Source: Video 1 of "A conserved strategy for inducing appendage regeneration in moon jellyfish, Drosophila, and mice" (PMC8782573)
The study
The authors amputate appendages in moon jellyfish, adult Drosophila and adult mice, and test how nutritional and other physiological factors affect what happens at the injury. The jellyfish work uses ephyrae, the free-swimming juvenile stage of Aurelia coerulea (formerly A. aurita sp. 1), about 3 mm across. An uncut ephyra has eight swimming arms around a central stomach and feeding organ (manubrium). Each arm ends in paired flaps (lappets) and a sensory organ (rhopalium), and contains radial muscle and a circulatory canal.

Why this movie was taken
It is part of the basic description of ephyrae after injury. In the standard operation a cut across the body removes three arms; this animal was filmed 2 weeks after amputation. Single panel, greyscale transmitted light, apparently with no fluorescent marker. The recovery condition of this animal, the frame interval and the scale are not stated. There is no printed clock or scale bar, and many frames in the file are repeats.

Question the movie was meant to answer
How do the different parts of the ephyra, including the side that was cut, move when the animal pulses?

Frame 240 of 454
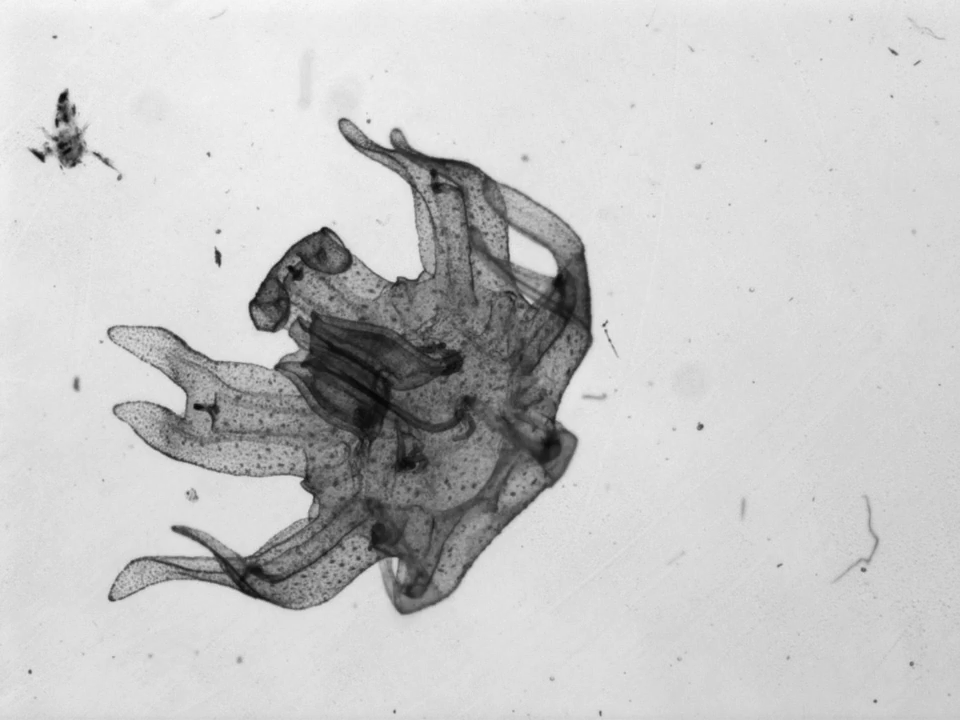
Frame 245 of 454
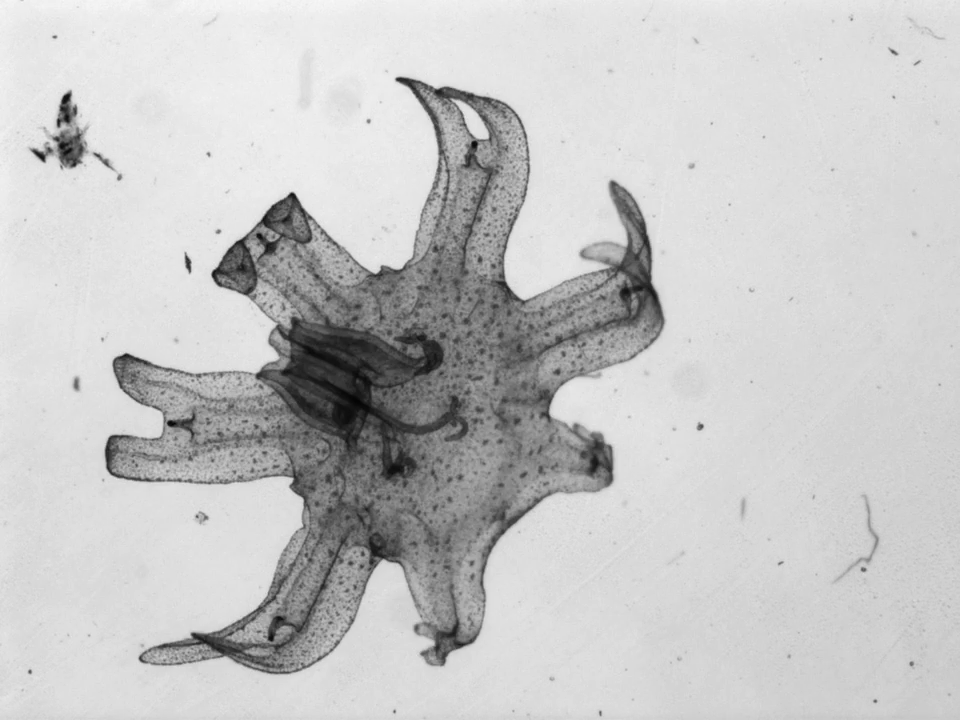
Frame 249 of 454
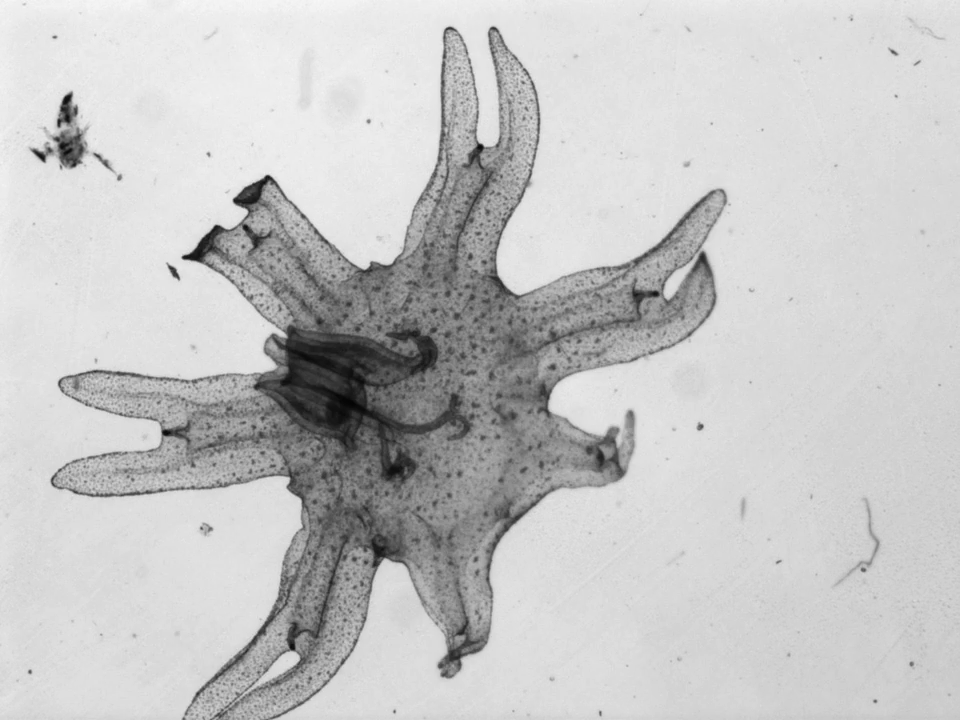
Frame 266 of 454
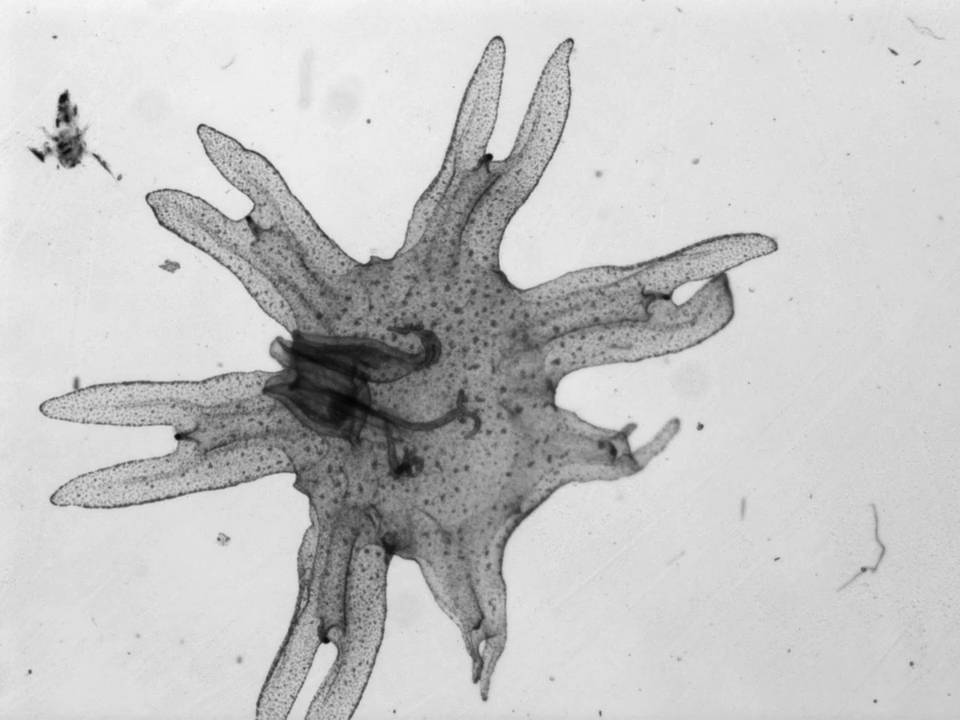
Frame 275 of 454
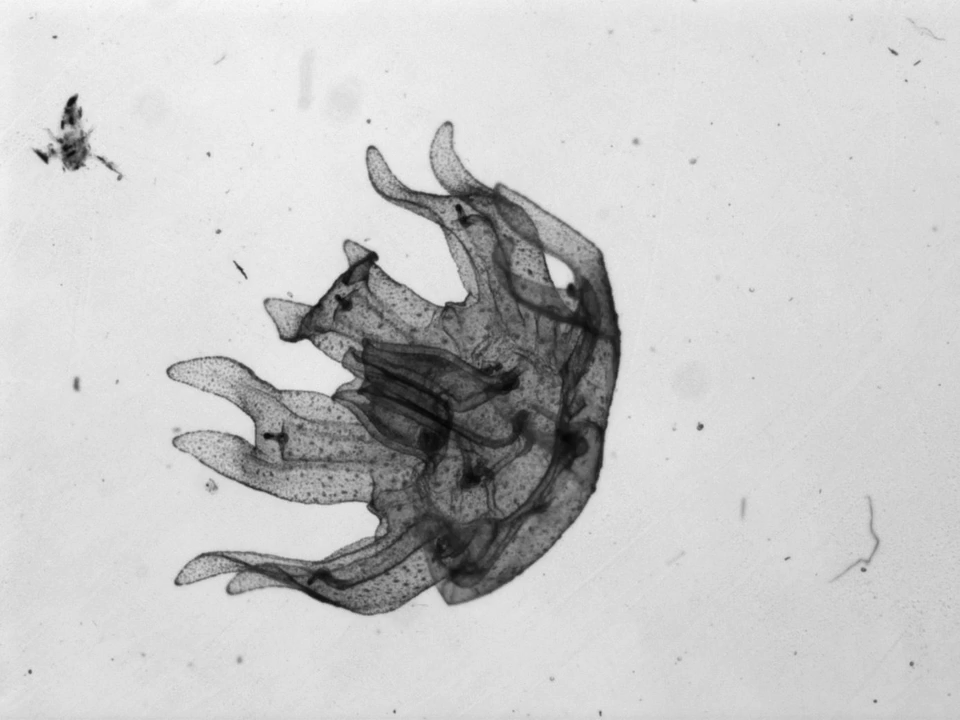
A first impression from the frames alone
The regrown side joins the whole-body swimming stroke and recoils with it on every pulse. Seen: the margin bearing the short arms folds over the disc in all five strokes recorded in the notes and reopens with the disc (245, 279, 382, 403, 424). A stomach crease continues across it at 236 and 378. Inference: healed disc muscle is probably reconnected to the motor nerve net, so recovery is functional as well as anatomical. Whether muscle inside the short arms contracts is unproven, because the disc could carry them.

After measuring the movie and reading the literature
The regrown side joins every swimming beat
In one young jellyfish filmed two weeks after losing three arms, the healed side with its two short new arms folded and reopened in all five completed swimming beats, as the authors already report; in one beat it was clearly first to move.

The test that would settle the cause, recording or stimulating muscle and nerve in the regrown tissue, cannot be made on this movie. What can be seen is motion, in one animal.

That animal has five long arms and, on the cut side, two short arms, each with a dark sense organ. In five of five completed strokes the cut margin and both short arms fold over the disc and reopen. The first reader is right, except that the frames listed (245, 279, 382, 403, 424) show reopening; folding is at 236, 270-275, 378, 395 and 412. Only 107 of 454 frames are distinct, so each stroke is sampled a few times and real time is unknown.

Is the cut side merely carried? One stroke argues against it. At 270 a fold runs along the upper short arm, across the cut margin and down the lower short arm, when four of five long arms have drawn in by 2% or less. The upper short arm has drawn in by 14% and the original long arm beside it by 8%; the lower short arm's 5% is within error. This supports a contractile, coupled margin. Whether muscle inside the short arms bends them is not shown: their flaps trail passively and they are foreshortened. The authors' stains of other animals show striated muscle in regenerates, continuous with body muscle, and nerves.

The main claim is not new. The paper states that regenerates contract synchronously with original arms and infers a functional neuromuscular network, citing this video.

The possible remainder is that the cut side may lead. It leads cleanly in one of five strokes. In two more (236, 378) the short arms move most, by a stomach mark and by a mark-free measure, but the distant upper-left arm also moves strongly, so no orderly spread from the cut side is shown. In the other two (395, 412) all arms are already moving. A last, incomplete event (450) starts at the top long arm. In intact Aurelia a beat is known to start at one sense organ and spread, so a local start would be expected; a start at a regrown organ would be the new part. Body tilt, low drag on short arms, the original neighbour arm and menthol during imaging all remain possible. I give it 0.15.

The only other movie shows tanks, so nothing here extends beyond this animal. High-speed filming of unanaesthetised animals, removing in turn the regrown and neighbouring sense organs, would decide it.

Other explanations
1. Passive carriage by uncut disc muscle. For: flaps trail outward at 236 and 378; in 2 of 5 strokes (395, 412) everything moves together when first seen. Against: local fold at 270. About 0.15 for the margin, 0.35 for the short arms.

2. Apparent lead of the cut side is drag or view (light short arms; tilted body hides left-arm bending). For: strong tilt; the distant upper-left arm also moves a lot at 236 and 378 (64 and 58 px); lower-left arm apparently lengthens by 11-20%, a projection or moving-mark effect. Against: at 270 the right long arm moves before other long arms; at 450 a long arm moves alone. About 0.55 as the main cause of the lead.

3. The beat starts at the original right long arm beside the cut. It moves at 270 (-8%, 19 px), more than the lower short arm. Not excluded.

4. Menthol desynchronises the arms. Methods say ephyrae were imaged anaesthetised in menthol, in the passage that also covers movies. Not excluded for this movie.

5. Splice or repeat artefact: repeats exist, but each stroke unfolds continuously. Rejected.

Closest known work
PMC8782573 (source, opened by word search): nearest; same movie, same finding, same inference. Left over: the order of movement at stroke onset, which 'synchronously' passes over.

PMC6999044 (Pallasdies 2019, opened by word search): reviews that contraction usually starts at one rhopalium and spreads round cuts, with turns starting on the inner side; cites a 30 +/- 14 ms initiating-to-opposite delay in 3-4 cm Aurelia. Same kind of local start; differs in not concerning regrown tissue.

PMC12344487 (halved Cassiopea ephyrae, opened by word search): two functional smaller ephyrae in about 2 weeks, muscle described; no stroke timing in the passages read.

PMC8156412 (review, opened by word search): symmetrization needs muscle contraction; cites rhopalium regeneration in Tripedalia (title only).

PMC7524552, PMC3206948: search abstracts only, not opened.

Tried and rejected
Whole-frame difference finds distinct frames but not stroke phase. Overlays mix disc shift with arm motion. Template matching fails on large folds and is weak for the upper short arm at 270 (score 0.48), so those points were read by hand. The stomach mark moves in big folds, so a mark-free test was added: it kept the short arms as the largest movers at 236, 270 (upper only) and 378, but did not support a smooth wave. Short-arm curvature and conduction speed could not be measured. My first version said the lead held at three of four onsets; that was too strong and is withdrawn. Searches found no paper on regrown rhopalia pacing Aurelia; the 2015 symmetrization paper did not come up.

